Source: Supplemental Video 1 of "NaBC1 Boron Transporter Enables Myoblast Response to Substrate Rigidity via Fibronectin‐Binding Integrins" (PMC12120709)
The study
The authors grow mouse C2C12 myoblasts on polyacrylamide hydrogels of three stiffnesses (soft 0.5 kPa, medium 9 kPa, rigid 35 kPa) coated with an adhesion protein, with or without soluble boron (0.59 or 1.47 mM), which stimulates the boron transporter NaBC1, and test how the cells respond mechanically.

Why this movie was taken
It belongs to a set of nine live recordings used to measure actin movement at the cell edge with kymographs. Cells were transfected with LifeAct, which labels filamentous actin (shown in grey), and left to adhere for 24 h. Single-panel confocal movie, 40x oil objective, one frame every 2 s for about 4 min; the clock is printed at top right. Scale bar 20 µm. The caption does not give the condition; from the file order it is probably the soft, fibronectin-coated gel without boron, but this is unsure.

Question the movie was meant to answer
How does actin move at the edge of the cell over these minutes, in which direction and how fast, on this substrate?

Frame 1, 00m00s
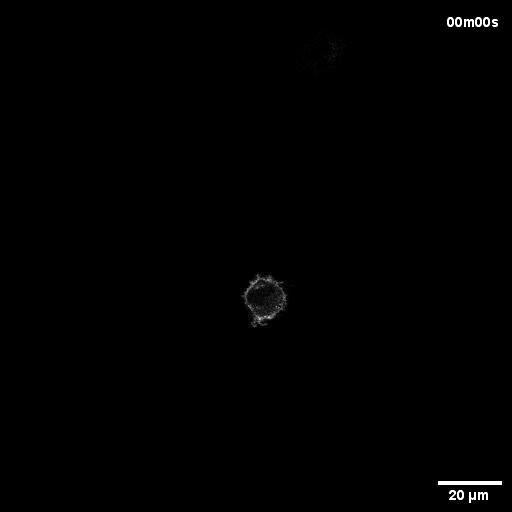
This myoblast is held in a molecular tug-of-war that the movie is meant to time. In adherent cells generally, actin polymerises against the edge membrane while myosin II pulls the network inward, giving retrograde flow. Integrins bound to the coated gel, through talin and vinculin, act as a clutch that can slow this flow and turn it into traction. Gel stiffness sets how quickly those bonds load, and active NaBC1, which is reported to cooperate with integrins, might change how well the clutch engages.

After 24 h of adhesion the cell is still round and only about 13 µm across, so it has hardly spread. LifeAct shows its filamentous actin concentrated in a thin cortical shell around a dim interior, with no stress fibres or broad lamellipodium in this optical section. Short actin-rich spikes stud the perimeter, probably filopodia or microspikes, though retraction fibres could look similar. The cortex is thickest on one side, where an irregular actin-rich projection extends outward, perhaps a ruffle or small protrusion. This polarity hints at a locally active edge.

Weak adhesion on a soft gel would explain the rounding, but the condition is unconfirmed, and poor health or recent division could too. One frame cannot reveal flow direction or speed.

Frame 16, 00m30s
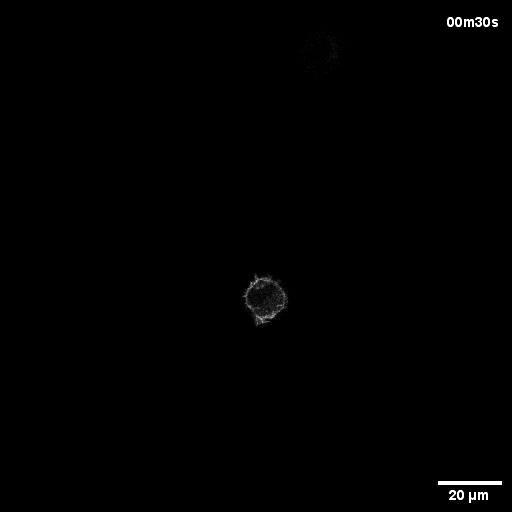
The cell remodels its actin mainly at the one-sided projection, while the rest of the cortex keeps its round outline and diameter. Over the 30 s the projection's loose, looped actin gathers into a compact wedge against the cortex, with a straighter strand running sideways from it. Its outer parts end roughly 0.5-1 µm closer to the cell body, or about 1-2 µm/min. This looks like a ruffle folding back or a weakly anchored protrusion being drawn in, probably by myosin pull together with actin turnover; tilting out of the optical section could look similar.

Some spikes, including one on the left flank, stay in place while others fade or reshape, so actin is turning over locally without net spreading. The persistent ones could be tethered to the gel, but adhesions are not labelled. The projection's inward movement fits poor clutch engagement, yet it is movement of a whole structure and does not measure retrograde flow through the network.

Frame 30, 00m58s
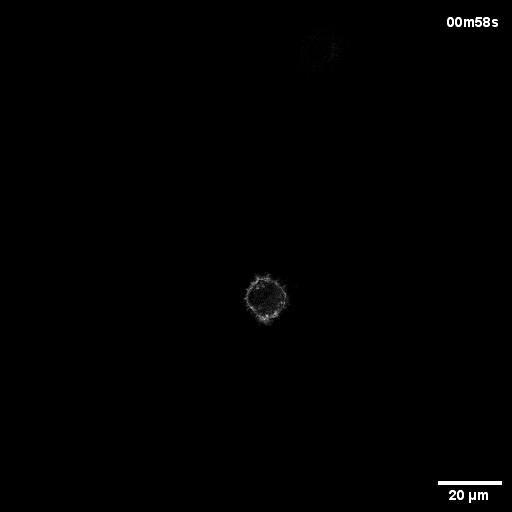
The cell goes on dismantling its one-sided projection, and the actin there collapses toward the cortex. Most of the change falls between about 34 and 48 s: the angular wedge and its sideways strand are lost, leaving a low, hazy cap centred 1-2 µm further along the perimeter. Its brightest actin now lies in a few patches at or near the cortex. Myosin-driven pulling, filament disassembly or folding of a ruffle out of the optical section could each explain this.

The cell gains no spread area, so whatever it polymerises here is not being held as a stable protrusion. Its whole cortex has also turned slightly: since the start the left-flank spike, the spikes and subcortical patches opposite the projection and other cortical marks have all stepped the same way round, by about 6° or 0.6 µm along the edge. The left-flank spike's shift toward the projection is therefore mostly this rotation and not sliding along the membrane. The turn is too small to account for all of the cap's displacement, so actin assembly probably also moved along the edge, as in a travelling ruffle. A cell that can turn like this is probably only loosely held by the gel.

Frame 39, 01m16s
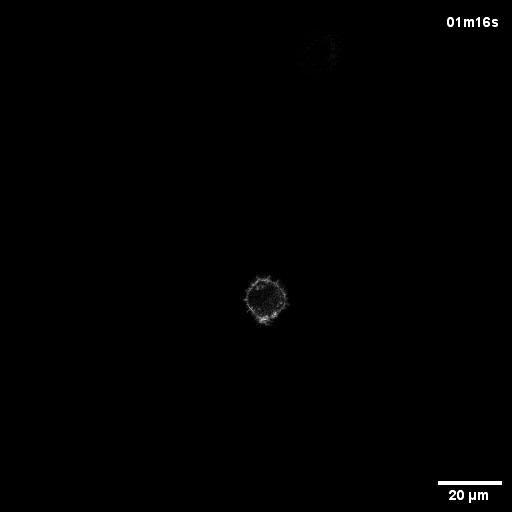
The cell stops collapsing its one-sided projection and packs filamentous actin back into it. The scattered LifeAct patches at its base merge into a dense band lying about 0.5-1 µm farther out than the brightest patches did, while the faint outer fringe reaches no farther than before. The cell is therefore probably assembling or gathering actin there without net edge advance. Renewed Arp2/3-driven branching could do this, as in ruffles of other cells, but myosin compaction or a fold returning to the optical section would look similar. The earlier loss thus looks more like one phase of a fluctuating ruffle than a final retraction.

Elsewhere the cortex keeps its diameter. The left-flank spike thickens nearly in place, and a new spike about 1 µm long stands out between it and the projection, beside a straight cortical actin segment. The neighbouring cortical patch and the opposite subcortical patches persist, so actin remodelling remains local, with no steady inward flow resolved.

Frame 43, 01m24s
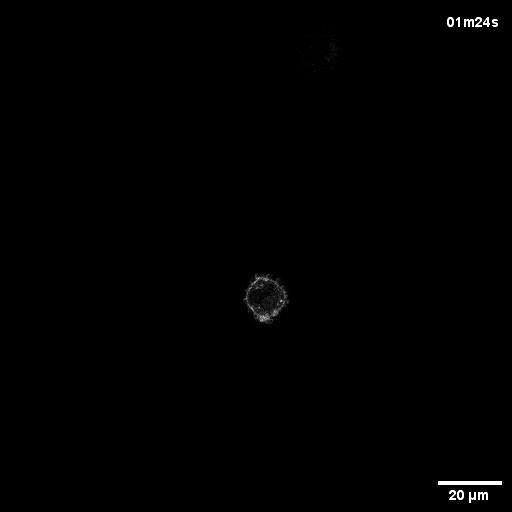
The myoblast keeps its actin-rich projection assembled but reorganises it: the dense band from the last note broadens into a coarse, patchy mass that merges with the cortex. A faint strand at the outer fringe hooks and loops within seconds without extending the edge. The cell is probably still assembling and disassembling actin here in near balance, as in a stalled ruffle, though slight folding through the optical section could look similar.

Beneath the cortex opposite the left-flank spike, one of the persistent actin patches brightens over several seconds into a compact spot. This suggests local polymerisation or contraction into a focus, perhaps an endocytic actin patch; LifeAct cannot distinguish these.

The left-flank spike persists but dims, while the neighbouring 1 µm spike is already gone, so it was transient or only briefly in section. Cortex, spike and patches all shift together by under 0.5 µm, away from the projection. A faint neighbouring cell in the same field does not make this shift, so it is the cell body moving, rather than the stage, and it is not retrograde flow.

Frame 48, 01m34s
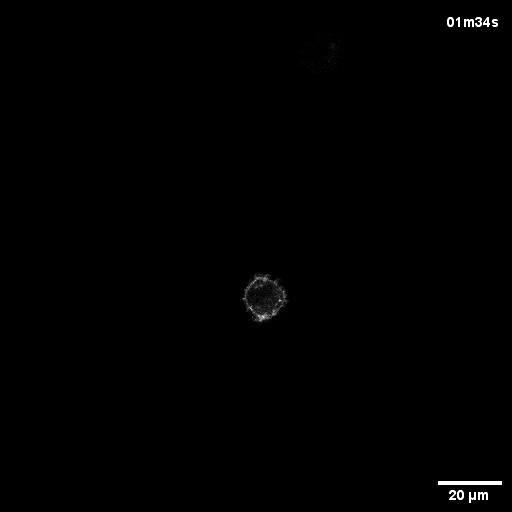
The myoblast keeps its projection in place while remodelling the actin inside it, so assembly and loss still roughly balance at this edge. The looped strand at the outer fringe disappears, probably disassembled, folded back or tilted out of the section. The patchy mass narrows and concentrates its LifeAct signal into a few bright foci near the base, while the tip reaches no farther. Myosin compaction or local polymerisation could each do this.

Between the left-flank spike and the projection, the straight cortical segment brightens into a compact focus, so filaments are probably being added or bundled there too. The left-flank spike also brightens again, so its earlier dimming was not the start of its loss.

The subcortical spot persists for the full 10 s and shifts with the cortex and spike by about 0.4 µm. It is therefore carried with the cell rather than streaming inward, and this shared drift must be subtracted before any edge flow is measured.

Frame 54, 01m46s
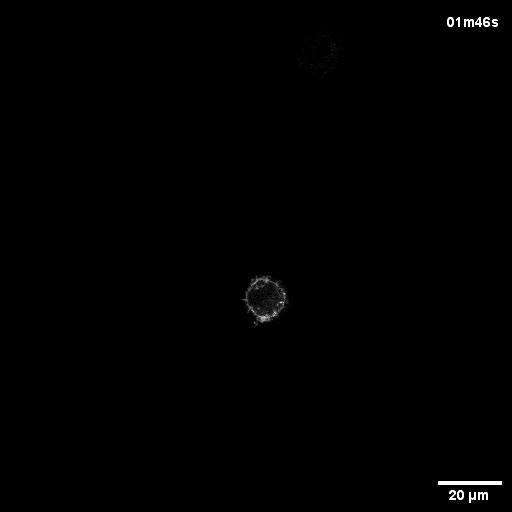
The myoblast sends faint actin outward again at its projection, while the main mass packs into a low, dense cap against the cortex. Faint patches appear about 1-2 µm beyond the cap from about 1:42, reaching nearly 3 µm from the cortex by 1:46 and apparently disconnected from it. They are probably parts of a ruffle or spike linked outside this section, so they are not clear edge advance.

The left-flank spike brightens along its length, but LifeAct lengthens it only slightly, from about 1.3 to 1.5-1.6 µm, hardly more than its variation from one frame to the next. A little filament addition is possible, but more of the spike tilting into section would look the same, so this is not clear filopodial growth. The cell drifts slightly away from that side, and the spike stays attached to its cortex.

The subcortical spot persists, carried by the drift, and further foci brighten along the cortex between it and the projection. This suggests that local assembly or contraction now involves more of this flank, without resolved inward flow.

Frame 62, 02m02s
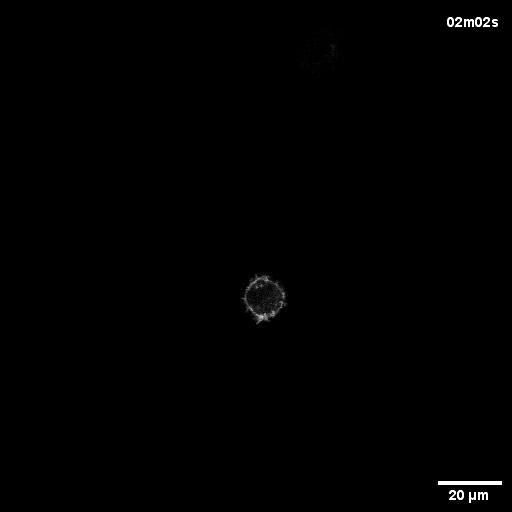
The myoblast re-forms its one-sided projection as a forked actin structure. The outlying patches first fade or merge into the basal cap by about 1:56. From about 2:00, a strand roughly 2-2.5 µm long runs outward from the condensed base, with a shorter arm beside it. Its tip reaches about where those patches lay, which supports a link outside the section. Appearing within about 4 s, it would need roughly 0.5 µm/s of growth, fast for filopodial polymerisation, so unfolding or swinging into section is likelier.

The left-flank spike holds its length at about 1.5 µm, flickering in brightness and moving with the cortex. It behaves as a stable small actin bundle carried by the cell, with no sign that its tip is fixed to the gel.

The bright subcortical spot disperses, and by 2:02 a hooked actin arc lies there, perhaps a small endocytic cup, though it is seen only briefly. The cell gains no spread area, and no steady retrograde flow is resolved.

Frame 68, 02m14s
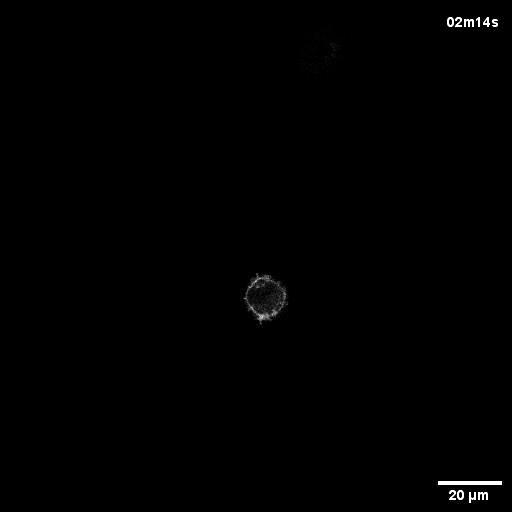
The myoblast keeps its projection but swings the long arm round on its base. By about 2:06-2:08 the oblique strand stands nearly perpendicular to the cortex as a thin spike. Its tip shifts about 0.5-1 µm sideways by 2:14 while reaching about the same 2.6-2.8 µm beyond the cortex. A pivoting filopodium or refolding ruffle explains this better than new tip growth, supporting the earlier swinging reading and suggesting that the tip is not firmly bound to the gel. Filopodia of other cells sweep their tips around an anchored base in a similar way, which has been ascribed to twisting of their actin shaft (PMC8960877). The shorter arm sinks into a hazy, actin-rich base, probably through disassembly or folding.

The left-flank spike stays about 1.4 µm long and moves with the cortex. The hooked arc is gone within about 2-4 s, too brief to support an endocytic cup over transient actin or a fold crossing the section. The bright focus beside the projection and the opposite subcortical patches persist. The cell neither spreads nor shows resolvable steady retrograde flow.

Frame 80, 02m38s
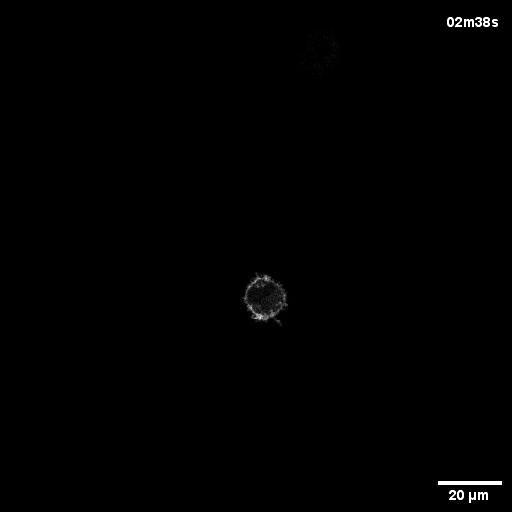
The myoblast gives up the upright spike on its projection, while a separate thin process appears farther along the edge. The spike still reaches about 2.5 µm beyond the cortex at 2:30 and is lost by about 2:34. Its actin-rich base spreads sideways, toward the left flank, into a low loop against the cortex. Disassembly, drawing-in or folding of the spike could each explain this.

The new process first shows at about 2:26 as a faint patch already 2-3 µm beyond the cortex. By 2:38 it is an oblique strand with a brighter distal segment, ending 4-4.5 µm out. Because its outer part appears first, a filopodium or retraction fibre swinging into section is likelier than growth from the cortex. Its patchy link to the cell leaves gel attachment unproven.

At the pole opposite the projection, beside the persistent subcortical patches, the cortex gathers actin into a focus whose sector is about 25% brighter than at 2:14. The cell therefore concentrates actin at a second cortical site, by local assembly or contraction, though a slight roll of the cell could bring more actin into section. The left-flank spike persists. The cell remains round and unspread, with no steady inward flow resolved.

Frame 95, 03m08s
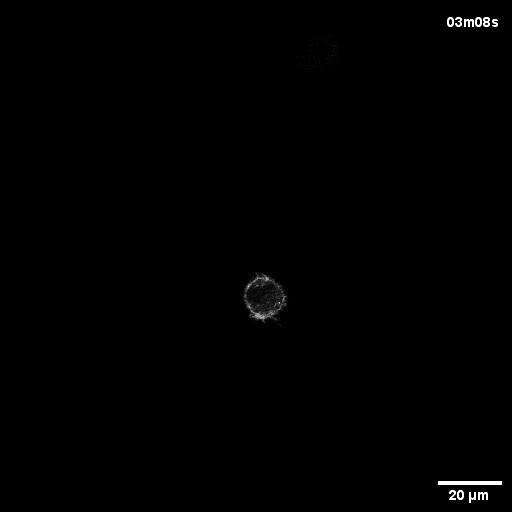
The myoblast briefly fills its oblique process with actin, then loses most of the shaft from view. By 2:44-2:48 LifeAct traces a nearly continuous strand about 3.5 µm long, joined to the cortex, which confirms that the earlier detached segment belonged to this cell. From about 2:50 the shaft dims and breaks up, and by 3:08 only a faint, flatter remnant lies within about 2-3 µm of the edge. A distal actin speck nevertheless stays 4.5-5 µm out until 3:06. The tip has therefore not been drawn in, and a shaft tilting out of section or thinning explains the fading better than retraction.

The neighbouring projection keeps its dense actin cap and puts out a new spike about 1 µm long. The left-flank spike shrinks to a stub under 1 µm. Spikes, patches and cortex have by now turned back about 6° from their position near 2:00, so the cell rocks about its centre, as a loosely held cell could. The cortical focus opposite the projection stays bright.

On the flank opposite the left-flank spike, a subcortical actin arc recurs and a sharp focus brightens beside it by 3:08. This could be a small endocytic or macropinocytic structure, though a membrane fold remains plausible.

The cell stays round, with no steady inward flow resolved.

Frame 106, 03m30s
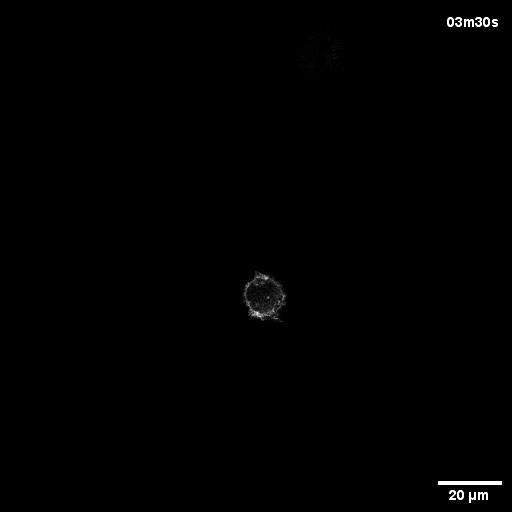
The myoblast keeps redistributing its actin without spreading. In the one-sided projection, the densest LifeAct shifts about 0.5-1 µm along the cortex, away from the oblique process, and the short spike there shrinks to a stub. The oblique process then returns. Its outlying speck slides from nearly 5 µm to under 4 µm from the cortex between 3:16 and 3:24, and by 3:26-3:30 a broken strand ends about 4 µm out. This quick in-and-out movement suits a process swinging through the section better than polymerisation.

At the opposite pole the cortical focus remains among the brightest sites in the cell, and by 3:30 a faint tent-like protrusion about 1.5 µm high rises beside it, perhaps a second small ruffle.

A compact actin spot appears about 4-5 µm inside the cell by 3:20 and persists with varying brightness. It did not travel from the subcortical focus, since both are visible at 3:22. An actin-coated vesicle moving vertically into section is possible. The focus later dims while its arc extends to the cortex, outlining a pocket compatible with a macropinocytic cup or a membrane fold. No steady inward flow is resolved.

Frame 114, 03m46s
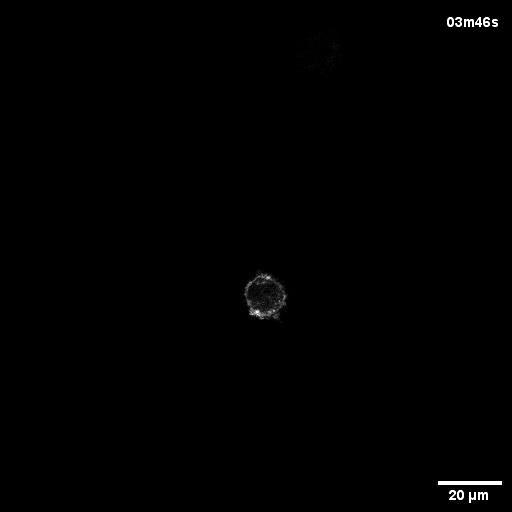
The myoblast takes down its actin-lined pocket, still without spreading. On the flank opposite the left-flank spike, the inner arc breaks into patches, although foci at its ends persist. No vesicle is seen leaving, so a transient fold or failed macropinocytic cup now fits better than completed uptake. The deeper actin spot fades almost in place from about 3:32 and is gone by 3:44, through actin loss or movement out of section.

Opposite the projection, the tent flattens by about 3:36-3:38, leaving at most a faint spike, so this small protrusion was not held. The subcortical patches below it are the same two that have lain about 2 µm beneath this cortex since the first frame, with similar depth and brightness. They are a stable internal actin structure, not a newly formed pocket or an old cortex left under a bleb. The cortical focus beside them stays bright.

The oblique process reaches about 5 µm at 3:34, shortens to about 3 µm within 2 s, returns by 3:40-3:44, then becomes a hazy patch about 2 µm long. Such rapid switching favours swinging or folding over polymerisation alone. The projection condenses actin into a bright basal focus, without resolvable steady inward flow.

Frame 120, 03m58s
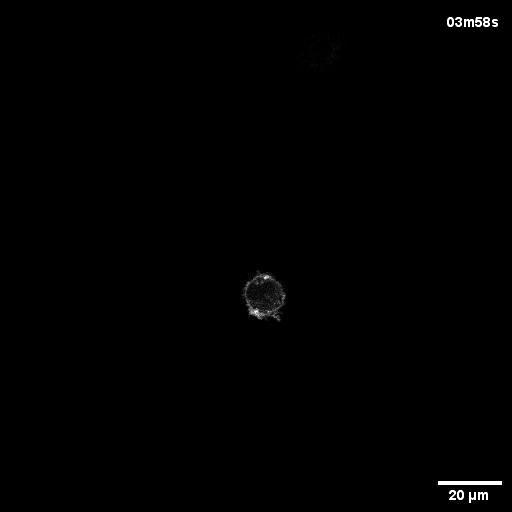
The myoblast puts its oblique process out again while its neighbouring projection stays full of actin. The hazy patch becomes a thin, broken strand by about 3:52, then an actin-rich process joined to the cortex and ending about 3.5 µm out at 3:58. Its repeated return at nearly the same place suggests a lasting process that swings through the section, although some filaments may be regrowing.

In the projection, the basal focus broadens into a dense wedge with little outward gain. Over the movie this sector has traded reach for density: cortical LifeAct there is about 70% brighter than at the start, while its outermost actin has fallen from 3.7 to under 2 µm beyond the cortex. At the opposite pole the cortical focus also ends brighter than it began, beside two subcortical patches that have not moved inward. Local assembly, myosin-driven packing or a slow roll of the cell could each contribute.

On the flank opposite the left-flank spike, the patchy pocket gives way to a thin, smooth cortex, further favouring a transient fold over completed uptake.

After nearly four minutes the cell is still round and unspread, without resolvable steady retrograde flow. This fits weak adhesion, but without adhesion markers or a confirmed condition it cannot show clutch slippage.

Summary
In adherent cells, actin polymerises against the edge membrane while myosin II pulls the network inward, and integrin clutches can turn this flow into traction. This C2C12 myoblast is probably weakly engaged. It stays round, about 13 µm across, with a thin LifeAct-rich cortex and no visible stress fibres or broad lamellipodium.

The cell remodels actin mainly in one sector. A projection there draws in by 0:58, refills by 1:16, and becomes a forked spike by 2:02. That spike pivots at 2:06-2:14 and is lost by about 2:34. A neighbouring oblique process appears from 2:26, fades by 3:08, and returns repeatedly until 3:58. Meanwhile the projection's cortex grows about 70% brighter as its outermost actin falls from 3.7 to under 2 µm beyond the cortex. From about 2:30 a second cortical focus builds at the opposite pole.

The cell gains no spread area. Its body moves about 0.9 µm, away from the projection, and rocks by about 6° and back, carrying spikes and subcortical patches along. A faint neighbour does not share the displacement, so this is not stage drift.

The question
The movie answers this partly: it shows how edge actin moves, but gives no reliable flow speed. The projection's outer edge moved inward at about 1.6 µm/min between 0:00 and 0:30. Later its faint outer actin moved out (1:34-1:50) and back, and the oblique process swung in and out within seconds. These are movements of whole structures, and tilting through the section could contribute.

After correcting for displacement, actin outside the cortex has an inward bias only in the projection's sector. Beneath the cortex no steady direction is resolved: a persistent pattern flowing at 2 µm/min with about half the contrast of the local fluctuations would have stood out, but fainter or short-lived flow could be missed. Any kymograph needs drift and rotation removed, or the rocking will look like actin movement.

Weak adhesion on soft gel would fit. In the same set, the cells of Videos 2 and 3 are also round, whereas those of Videos 4 and 7 are spread with stress fibres, as expected if the first recordings are the soft gels. The condition is still unconfirmed and clutch slippage is not shown.

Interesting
1. The cell keeps its dense actin in the same sector for four minutes, and a second focus builds opposite it. This could be lasting polarity without spreading, perhaps from local Rac-Arp2/3 activity, or actin brought into section by a slow roll. I am confident of the persistence and brightening, not the cause. A Rac biosensor with the Arp2/3 inhibitor CK-666 and volumetric imaging would test it.

2. The cell turns and its processes pivot or reappear within seconds (2:00-2:14, 2:26-3:58), which suggests both are held loosely. When the oblique shaft fades (2:50-3:06) its distal speck stays 4.5-5 µm out, so it is probably not retracting. Filopodia in other cells sweep by twisting their actin shaft (PMC8960877). I am moderately sure, because a single section cannot separate swinging from regrowth. Fast volumetric imaging with a membrane dye, a vinculin marker and gel beads would show tip position and attachment.

3. The cell outlines transient pockets on one flank (2:02, 3:08-3:46), which could be failed macropinocytic cups or membrane folds; confidence is low, and fluorescent dextran would test uptake. It shows none of the rounded, thin-rimmed blebs, several µm across, seen on the round cell of Video 2. The two actin patches opposite the projection stay about 2 µm beneath the cortex throughout, so they are a stable internal structure of unknown identity; a membrane or endosome marker would help identify them.

